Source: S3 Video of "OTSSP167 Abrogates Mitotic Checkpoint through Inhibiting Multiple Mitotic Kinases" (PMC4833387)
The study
The authors treat cultured human cells with OTSSP167, a small molecule developed as an inhibitor of the kinase MELK, and test whether it affects mitosis, using live imaging, biochemistry and immunofluorescence.

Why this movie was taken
It is the solvent control for an experiment in which a compound is added to cells already blocked in mitosis with nocodazole, a drug that depolymerises microtubules. Here only DMSO was added, and nocodazole was kept in the medium. The cell is an MCF7 human breast cancer cell stably expressing mRFP-histone H2A (red, marks chromosomes), overlaid on phase contrast (grey). Single panel, widefield, 40x objective, one frame about every 3 min. The printed clock (hr:min:sec) runs from 00:01:10 to 02:59:16; filming began about 4.3 min after DMSO addition because of refocusing. No scale bar is given. Part of another cell is visible at the edge of the first frame.

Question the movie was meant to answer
What happens to the cell's shape and its chromosomes over about 3 h in nocodazole after solvent alone is added?

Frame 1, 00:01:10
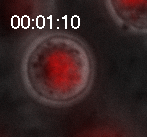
This MCF7 cell is held in mitosis, and the experiment asks whether it stays there when only solvent is added. Normally, spindle microtubules capture kinetochores and align the chromosomes. From other work, each unattached kinetochore helps generate the mitotic checkpoint complex (Mad2, BubR1, Bub3 and Cdc20), which restrains APC/C. Nocodazole removes the microtubules, so the checkpoint stays on, cyclin B1 and securin are preserved, and Cdk1 stays active. Cdk1 activity keeps chromatin condensed and supports rounding, in which a contractile actomyosin cortex works against internal pressure.

The frame fits that arrest. The cell has a smooth, almost circular outline with a phase halo, as expected of a tall, rounded cell. Its H2A-labelled chromatin forms one irregular, slightly off-centre mass, with no metaphase plate or separated sister sets, while dark granules lie in the surrounding cytoplasm. Widefield blur hides individual chromosomes, so condensation and nuclear-envelope loss are inferred from cell shape and the known block. The partly visible neighbour also has a curved edge and is probably rounded.

If the checkpoint holds, the cell should remain round with its chromosomes clustered. Exit would appear as respreading and chromatin decondensation, probably without anaphase, since there is no spindle. This control shows whether the arrest lasts without inhibitor.

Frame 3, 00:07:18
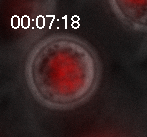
The cell remains in its mitotic state through the first minutes in solvent. Its outline stays smooth and circular with no spreading or blebbing, so cortical tension still appears to balance internal pressure. The H2A-labelled chromosomes remain a single off-centre mass, and small changes in its edge and brightness are no larger than focus and widefield blur could produce. The partly visible neighbour also keeps its curved edge.

The dark cytoplasmic granules change their arrangement around the chromosomes between frames, although refocusing may contribute. With microtubule tracks removed, any real movement is probably passive or actin-driven jostling.

This stability fits a working checkpoint but cannot yet prove it. In other work, cells forced out of the checkpoint need minutes to tens of minutes to degrade cyclin B1 and reverse Cdk1 phosphorylations before their shape changes. Only about ten minutes have passed since DMSO, the first four unfilmed, so this mainly shows that solvent causes no early visible disturbance.

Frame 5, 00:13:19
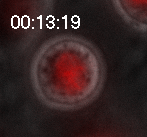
The cell is still arrested in mitosis, now about 17 minutes after DMSO addition. Its round outline keeps the same diameter, so the cortex shows no sign of relaxing toward the flat interphase shape.

The H2A-labelled chromosomes stay in one cluster, though the mass looks slightly narrower and more elongated, with more granular cytoplasm on one side. Without spindle fibres to fix their position, the chromosomes could be shifting as a group, or the loosely attached round cell could be rolling and showing the cluster from another side; a small focus change could look similar. The cell also shifts by about 6% of its diameter and its rounded neighbour moves the same way, while the out-of-focus cells attached around them stay put. Field drift therefore does not explain this. Two weakly held mitotic cells carried the same way, perhaps by flow of the medium, would fit.

The narrowing does not suggest a metaphase plate, and nothing separates or decondenses. The arrest is holding, as expected if unattached kinetochores still restrain APC/C.

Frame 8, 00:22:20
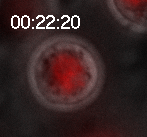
The cell keeps renewing its arrest, now about 26 minutes after DMSO addition. It is still round and has not spread, and its H2A-labelled chromosomes remain in one compact cluster. From other work, this checkpoint must be maintained continuously: the Mad2-containing inhibitory complexes are constantly taken apart, and unattached kinetochores replace them. Inhibiting Mps1, Aurora B or Haspin can override a nocodazole arrest (PMC4728306), whereas blocking the catalytic activity of Bub1 alone has only minor effects on the checkpoint (PMC4769170). A drug hitting the right kinases could therefore release such a cell, which is why this solvent control matters.

The cluster has lost the elongated look I noted at 00:13:19 and is broader again, with a fainter lobe along one edge. The cytoplasmic granules turn together by about 10° around the cell over the same interval, so slow turning of the weakly attached cell probably contributes, alongside jostling of unanchored chromosomes or slight refocusing. Dark granules stand out more strongly on one flank of the cluster, perhaps because the chromosomes exclude organelles, though focus also affects their contrast. The neighbour also keeps its rounded edge.

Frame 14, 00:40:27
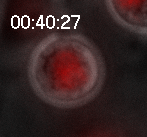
The cell is still arrested about 44 minutes after DMSO, well into the minutes to tens of minutes that forced exit takes in other work, so this stability is stronger evidence that the checkpoint is holding, though a slower exit is not excluded. The cell keeps its round outline and diameter, and its H2A-labelled chromosomes stay in one off-centre cluster without separating or visibly decondensing. The neighbour also stays round.

The cell's margin is disturbed. A faint, rounded outline without H2A signal appears against the edge facing the neighbour at 00:28:24 and is clearer at 00:31:23. By 00:34:26 it lies flatter and roughly a tenth of the way round the margin, away from the neighbour, and the halo there stays interrupted through 00:40:27. This may be a bleb: in other cells, internal pressure lifts membrane off a weak patch of cortex, then actomyosin reassembles and pulls it back within about 1–2 minutes (PMC4632591). This disturbance lasts longer and travels along the surface while the cytoplasmic granules hardly turn, so successive blebs at neighbouring sites, or loose material sliding over the cell, fit better than one bleb. Either way, the round shape persists, so the cortex has not relaxed as a whole.

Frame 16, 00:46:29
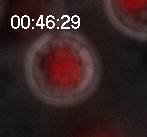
The checkpoint arrest is holding at about 50 minutes after DMSO. The cell stays round with an unchanged diameter, so its cortex is not relaxing toward respreading. The H2A-labelled chromosomes remain one cluster, with organelle-rich, dark cytoplasm on its flanks. The cluster looks smoother and more evenly bright than at 00:40:27, but it has not expanded or split. Decondensation should make it larger and more diffuse, so small rearrangements of unanchored chromosomes or a focus change are more likely.

The gap in the halo persists where the disturbance came to rest, and the nearby margin looks uneven. A single bleb would normally have healed by now. Repeated local cortical weakness or material resting on the edge could explain it, but no new protrusion is clear.

The neighbour, still round, shifts toward this cell while this cell moves in a different direction, as loosely attached mitotic cells can.

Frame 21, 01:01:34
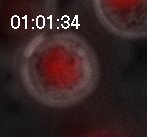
The checkpoint is still holding at about 65 minutes after DMSO: the cell stays round at its previous diameter, and the H2A-labelled chromosomes remain one cluster with no separation or loss of compaction. A dark spot now indents the cluster on the side toward the neighbour, with a fainter chromatin lobe beyond it. This may be organelles wedging among unanchored chromosomes, or simply overlying them in widefield.

The margin is changing locally again. From 00:58:33 the halo breaks at a second site, on the flank away from the neighbour, and by 01:01:34 the stretch between the two breaks is bright and nearly straight. The cortex there may be flattening beside small, poorly resolved blebs, or it may be pressed by an adjoining flat cell; phase contrast cannot separate these. The change stays local, so it does not look like respreading.

The neighbour keeps its rounded edge and slides further past this cell, exposing more granular cytoplasm while its chromatin stays clustered.

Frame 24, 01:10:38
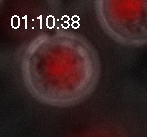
The arrest continues at about 74 minutes after DMSO. The cell keeps its diameter and round shape, and its H2A-labelled chromosomes stay in one compact cluster, so nothing suggests that APC/C has been released. In the companion movie of a nocodazole-blocked cell given OTSSP167, flattening is under way by about 01:05, so this control has now outlasted that timing. The dark spot indenting the cluster persists through 01:07:36 and is fainter by 01:10:38. This fits organelles shifting around or over unanchored chromosomes, although focus could also hide it.

The margin recovers only in part. By 01:04:35 the break on the flank away from the neighbour has largely closed and the flattened stretch bows outward, although it stays bright. From 01:07:36 a narrow break returns slightly closer to the other one, where a dark notch becomes clearer by 01:10:38. In the companion movie a dark notch in the halo precedes respreading and lengthens into a pointed process. Here neither break lengthens, which argues against exit. Local cortical remodelling, a small attached protrusion or shifting contact with an underlying cell all remain possible.

The neighbour moves further into view, still round, with its chromatin in one compact mass, so it too appears to be arrested.

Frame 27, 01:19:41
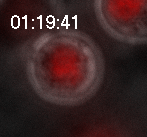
The cell is still arrested about 84 minutes after DMSO. It stays round at the same diameter, and its H2A-labelled chromosomes remain in one cluster. The cluster is slightly more compact than at 01:10:38, covering about a tenth less area, the opposite of what decondensation would give. Granules stay equally sharp, so regrouping of unanchored chromosomes or a turn of the cluster explains this better than focus. Nothing suggests that cyclin B1 is being lost.

At the margin, the dark notch fades while the break on the flank away from the neighbour deepens at 01:13:38, narrows at 01:16:39 and is wider at 01:19:41. The break faces a hazy grey area, and out-of-focus H2A signal nearby points to other cells. This makes contact or overlap with a flatter cell more plausible, though repeated weakening of the cortex remains possible.

The cell also shifts slightly toward its round, still-condensed neighbour, consistent with weak mitotic adhesion.

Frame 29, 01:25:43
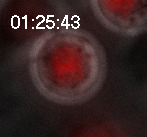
The checkpoint is still holding at about 90 minutes after DMSO. The cell keeps its diameter and is, if anything, more evenly round than at 01:19:41, so its cortex has not begun to relax. The H2A-labelled chromosomes stay in one cluster, with a dark spot again at the edge toward the neighbour. The cluster has become rounder and sits close to the middle of the cell, whereas it was elongated and off-centre when filming began. Without a spindle to place them, the chromosomes have probably settled slowly, or the cell now shows them from another side; nothing separates or decondenses.

On the flank away from the neighbour, the break in the halo narrows to a fine dark line by 01:25:43 without fully closing, while the flattened stretch bows outward. The line lies about 10° further from the neighbour than at 01:19:41, though the granules inside barely turn. A disturbance that slides over the cell suits a changing contact with the hazy cell beside it, or something moving on the surface, better than a fixed weak patch of cortex.

The neighbour moves separately from this cell, so shared drift cannot explain it. Its margin develops a bright, blunt corner, perhaps a local cortical or contact change, but its chromatin remains compact.

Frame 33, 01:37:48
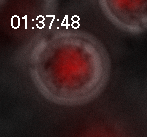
The checkpoint still holds at about 102 minutes after DMSO. The cell keeps its diameter and overall round shape, and its H2A-labelled chromosomes stay in one compact cluster with no separation or decondensation. The cluster sits slightly further from the flattened flank, where a dark, chromatin-free patch of cytoplasm persists. Unanchored chromosomes and organelles could shift this way, as could slight rolling of the cell.

The flattened stretch changes again. The halo breaks at both of its ends become more distinct, clearly by 01:31:45, and by 01:37:48 the stretch is straighter, with a dark notch at the end nearer the neighbour. Both breaks shift about 10° the same way along the margin and keep their spacing, while the granules inside turn by a similar amount. The cell is therefore probably turning in place and carrying this stretch with it. A hazy grey band beside this flank, probably the edge of a flatter cell, becomes clearer, so contact or overlap could still shape the stretch, as could local cortical weakening.

The neighbour draws back out of view, still round and with compact chromatin, so it too shows no sign of exit.

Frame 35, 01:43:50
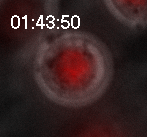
The checkpoint is still holding at about 108 minutes after DMSO. The cell stays round at essentially the same diameter, and its H2A-labelled chromosomes remain one cluster. The cluster looks slightly narrower and smoother-edged, the opposite of decondensation, although regrouping of unanchored chromosomes or a focus change could produce this. The dark, chromatin-free patch persists beside it, so the organelles there have barely rearranged.

The cell edges away from the hazy grey band on its flattened flank while that band stays in place, so this is real movement and fits weak mitotic adhesion. As it moves, the flattened stretch loses brightness and follows the round outline more closely, but the dark notch at the end nearer the neighbour becomes more distinct and the break at the other end stays open as a narrow dark line. Margin changes that accompany this displacement modestly favour shifting contact or overlap with a flatter cell, though local cortical remodelling is not excluded.

The neighbour also moves away, with compact chromatin. Its halo now has a dark break, but it shows no respreading.

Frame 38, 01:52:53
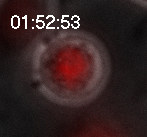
The checkpoint is still holding at about 117 minutes after DMSO. The cell stays round at the same diameter, and its H2A-labelled chromosomes remain one cluster without separation or decondensation. The brightest chromatin now lies slightly nearer the flattened flank, and the dark patch there is less distinct, so chromosomes and organelles have probably shifted against each other, although focus could contribute.

The margin changes late. The narrow break further from the neighbour stays open at 01:46:50 and is fainter, and slightly further along the edge, by 01:49:52. By 01:52:53 a much darker body that reaches beyond the outline sits about 20° further along still, while a trace of the older break remains. It is therefore a new disturbance beside the old one. A small bleb, a thin attached protrusion or material on the surface could look like this. The cell sits slightly closer to the hazy band at that moment, which would also fit renewed contact with a flatter cell, but the shift is little more than frame-to-frame jitter.

The neighbour moves abruptly away between 01:46:50 and 01:49:52 while this cell stays put. It probably rolled or slid on weak mitotic adhesions. Only its edge remains in view, so its chromatin can no longer be assessed.

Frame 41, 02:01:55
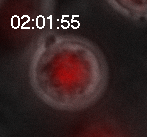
The checkpoint is still holding at about 126 minutes after DMSO. The cell stays round at the same diameter, and its H2A-labelled chromosomes remain one cluster that neither separates nor decondenses.

The margin remodels at both ends of the flattened flank, in opposite directions. The dark body further from the neighbour is gone by 01:55:54, leaving two small breaks that fade by 01:58:54, and the flank between the ends becomes more curved. The body's loss comes with a small shift away from the hazy band, but the cell shifts back by 01:58:54 without the body returning. This weakens contact with a flatter cell as its cause and favours a short-lived bleb, a small protrusion or passing material. The notch nearer the neighbour persists, broadens at 01:58:54 and forms a rounder, sharper dark body by 02:01:55. This is long for a single bleb, so repeated blebbing or material stuck to the surface is more likely.

The neighbour slides abruptly back into view after 01:58:54, much further than this cell moves. It still has a curved edge and bears a similar dark spot, but too little of its chromatin shows to judge arrest.

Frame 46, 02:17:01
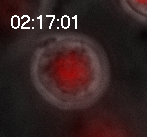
The checkpoint is still holding about 141 minutes after DMSO. The cell keeps its round shape and diameter, and its H2A-labelled chromosomes remain one compact cluster, with only small edge changes that unanchored chromosomes or focus could produce. Unattached kinetochores are therefore probably still restraining APC/C.

The dark body on the margin stretches along the surface by 02:04:55, becomes two-lobed by 02:07:57, shrinks to a fainter spot by 02:14:00, then lies elongated and flatter at 02:17:01. Such persistence without clean retraction weakens a single bleb further. It sits where the hazy grey band meets the cell, and that band swings from running away from the cell to sweeping along its flank. This revives shifting contact with a flatter cell as an explanation, alongside repeated small blebs or adherent material.

The neighbour draws away from 02:10:59 and loses its dark spot. Its chromatin comes back into view as a bright mass, and its edge stays curved, so it probably remains arrested too, though most of it is out of view.

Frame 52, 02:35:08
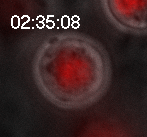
The checkpoint is still holding at about 159 minutes after DMSO. The cell stays round at the same diameter, and its H2A-labelled chromosomes remain one compact cluster, with no sister separation or decondensation. Dark, chromatin-free patches beside the cluster become more distinct, probably because organelles are shifting around unanchored chromosomes, although sharper focus could contribute.

The cell turns in place. Its granules rotate together by about 10° by 02:23:03 and back by about as much by 02:32:05, as a weakly attached sphere can. The dark body on the margin swings one way and then back with them, so it is probably part of this cell or stuck to it rather than fixed to a neighbouring flat cell. It draws together from its elongated form into a rounder body by 02:23:03, then shrinks to a small notch that persists while the flank around it curves more smoothly. The hazy band fades over the same period, yet the notch remains. A small persistent bleb or adherent material remains plausible.

The neighbour begins shifting back by 02:32:05, then moves abruptly into view while this cell barely moves, consistent with weak mitotic adhesion. Its rounded edge and bright, compact chromatin strengthen the case that it is also still arrested.

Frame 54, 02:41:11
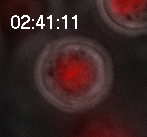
The checkpoint is still holding at about 165 minutes after DMSO. The cell stays round at the same diameter, and its H2A-labelled chromosomes remain one compact, slightly more evenly rounded cluster, with no sign of separation or decondensation. Its kinetochores are therefore probably still producing enough inhibitor to restrain APC/C.

The persistent notch on the margin resolves. It shrinks by 02:38:08 and is gone by 02:41:11, leaving only a faint step in the halo. A bleb finally drawn in by actomyosin or the loss of adherent material would fit. However, some cytoplasmic granules also fade, so slight rolling or a focus change could have hidden it. The hazy band beside this flank is somewhat clearer as the notch vanishes, which further weakens contact with a flatter cell as its sole cause, although the cell does move slightly away from the band.

The neighbour shifts sideways independently, still round with bright, compact chromatin, so it too appears arrested.

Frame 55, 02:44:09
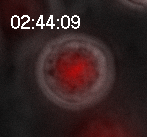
The checkpoint is still holding at about 168 minutes after DMSO: the cell stays round at the same diameter, and its H2A-labelled chromosomes remain one cluster. The bright core of the cluster is slightly smaller and more drawn out than at 02:41:11, with dimmer, uneven chromatin around it, but the cluster as a whole covers about the same area. Nothing separates, so unanchored chromosomes regrouping, or a small focus change, is more likely than early decondensation.

The notch has not returned, and the faint step it left in the halo is smoother. Dark granules beside the cluster on that flank are distinct again, so poor focus is now a weaker explanation for its disappearance. Retraction of a small bleb or loss of adherent material remains more plausible, though rolling could still hide it.

The neighbour moves abruptly away within one interval, while this cell shifts only slightly. It probably rolled or slid on weak mitotic adhesions. Only its curved edge remains in view, so its chromatin can no longer be assessed.

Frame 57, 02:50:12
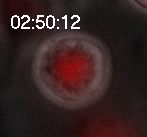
The checkpoint is still holding at about 174 minutes after DMSO. The cell stays round at the same diameter, so its cortex shows no sign of the relaxation that would precede respreading. Its H2A-labelled chromosomes remain one cluster without separation. The cluster has become broader, dimmer at its centre and more evenly bright, while its total H2A signal hardly changes. Early decondensation would look like this, but the cluster is still no larger than in the first frames, the granules are less sharp and the cell is fully round. Slight defocus or loosening of unanchored chromosomes is therefore more likely.

By 02:50:12 the cell has shifted slightly toward the hazy band on the flank where the notch had been, yet the notch does not reappear. This modestly weakens contact with a flatter cell as its cause and fits a retracted bleb or lost material better. The dark granules on that flank persist, while the cytoplasm toward the neighbour rearranges a little.

The neighbour slides almost out of view by 02:47:11, then partly returns. Its edge remains curved, but too little shows to judge its chromatin.

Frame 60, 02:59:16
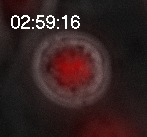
The cell ends the movie still arrested, about 183 minutes after DMSO. It stays round at the same diameter, and its H2A-labelled chromosomes remain one compact cluster. The cluster is slightly broader still at 02:53:14, then tightens and brightens at its centre by 02:59:16, so the broadening at 02:50:12 was not the start of decondensation. Dark granules scallop its edge, probably organelles pressing against unanchored chromosomes.

The margin is disturbed once more, on the side opposite the hazy band. A wide halo gap opens by 02:53:14 with small dark bodies just outside it, narrows at 02:56:14 and leaves only a small notch by 02:59:16. This fits a bleb or cortical gap being repaired, though passing material could look similar. The faint step in the halo beside the hazy band also returns, so that flank had not fully recovered. The neighbour slides out of view.

Solvent alone therefore did not release this cell over three hours. That is what sustained checkpoint inhibition of APC/C predicts, although cyclin B1 was not imaged. In other cell lines, arresting drug doses hold cells in mitosis for several hours before they slip out or die (PMC9520339), so eventual slippage remains untested.

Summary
Nocodazole removes the microtubules that would attach and align chromosomes. From other work, unattached kinetochores then keep producing the Mad2–BubR1–Bub3–Cdc20 inhibitor, which restrains APC/C and preserves cyclin B1 and Cdk1 activity. Cdk1 activity keeps chromatin condensed and the actomyosin cortex tense.

The cell behaves as this model predicts. From 00:01:10 to 02:59:16 it stays round, its diameter varying by no more than about 5%, and its H2A-labelled chromosomes stay in one cluster. The cluster begins elongated and off-centre and becomes rounder and more central over the first 90 minutes, probably as unanchored chromosomes settle or the cell turns. It broadens slightly from 02:47:11 to 02:53:14 and then tightens, ending about a tenth smaller in area than it began.

The margin changes more. A faint outline appears at 00:28:24 facing the neighbour and slides along the edge, leaving a break in the halo. A second break opens at 00:58:33. The two bound a flattened stretch and later shift together along the margin. A dark body persists at the first break from about 02:02 and disappears by 02:41:11, though a faint step returns. Another gap opens opposite at 02:53:14 and largely closes. None spreads into general relaxation. The neighbour stays round where visible but repeatedly moves in and out of view.

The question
After solvent alone, the cell remains rounded and its chromosomes remain clustered for the whole movie, with no respreading, sister separation or visible decondensation. The frames at 00:01:10, 00:46:29, 01:37:48, 02:17:01 and 02:59:16 show this directly. The movie answers the question clearly for this cell: DMSO did not release it from nocodazole arrest within about three hours. In the companion movie with OTSSP167, the cell is flattening by about 01:05 and its chromatin area roughly doubles by the end, so this control lasts well past the time at which release would have been visible.

It supports the underlying mechanism only partly, because neither checkpoint proteins nor cyclin B1 was imaged, and widefield blur hides individual chromosomes. One fully visible cell gives no frequency, and the neighbour supports the result only intermittently. Later slippage cannot be judged here.

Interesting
1. The margin is disturbed repeatedly on one flank (00:46:29, 01:37:48, 02:17:01), and the breaks travel along it rather than staying at one site. Blebbing, adherent material, contact with a flatter cell or a small attached protrusion could explain this. In the OTSSP167 movie a dark notch precedes respreading and lengthens; here it never does. Confidence is high that the disturbance recurs and moves, low about its cause. Membrane, F-actin and myosin II markers imaged every few seconds would separate these.

2. The rounded cells are held weakly. The neighbour makes abrupt moves within single intervals while this cell barely shifts and the surrounding attached cells stay put (01:46:50–01:49:52, after 01:58:54, 02:41:11–02:44:09). This cell also turns in place by about 10° and back between 02:17:01 and 02:32:05, its granules and marginal dark body moving together. I am confident of the independent movement and the turning, unsure of the cause; retraction fibres detaching or flow of the medium are possible. Adhesion or membrane markers and a still-medium control would test it.

3. The chromosomes stay clustered without a spindle while dark granules remain around them. In other work, Ki-67 keeps chromosomes apart at this stage and its loss makes them stick into one mass (PMC8786303), so they are probably confined rather than fused. Organelle or membrane crowding, or actin, might confine them. Confidence is moderate for the clustering, low for the mechanism. Confocal imaging with ER and actin markers, then actin disruption, could test it.

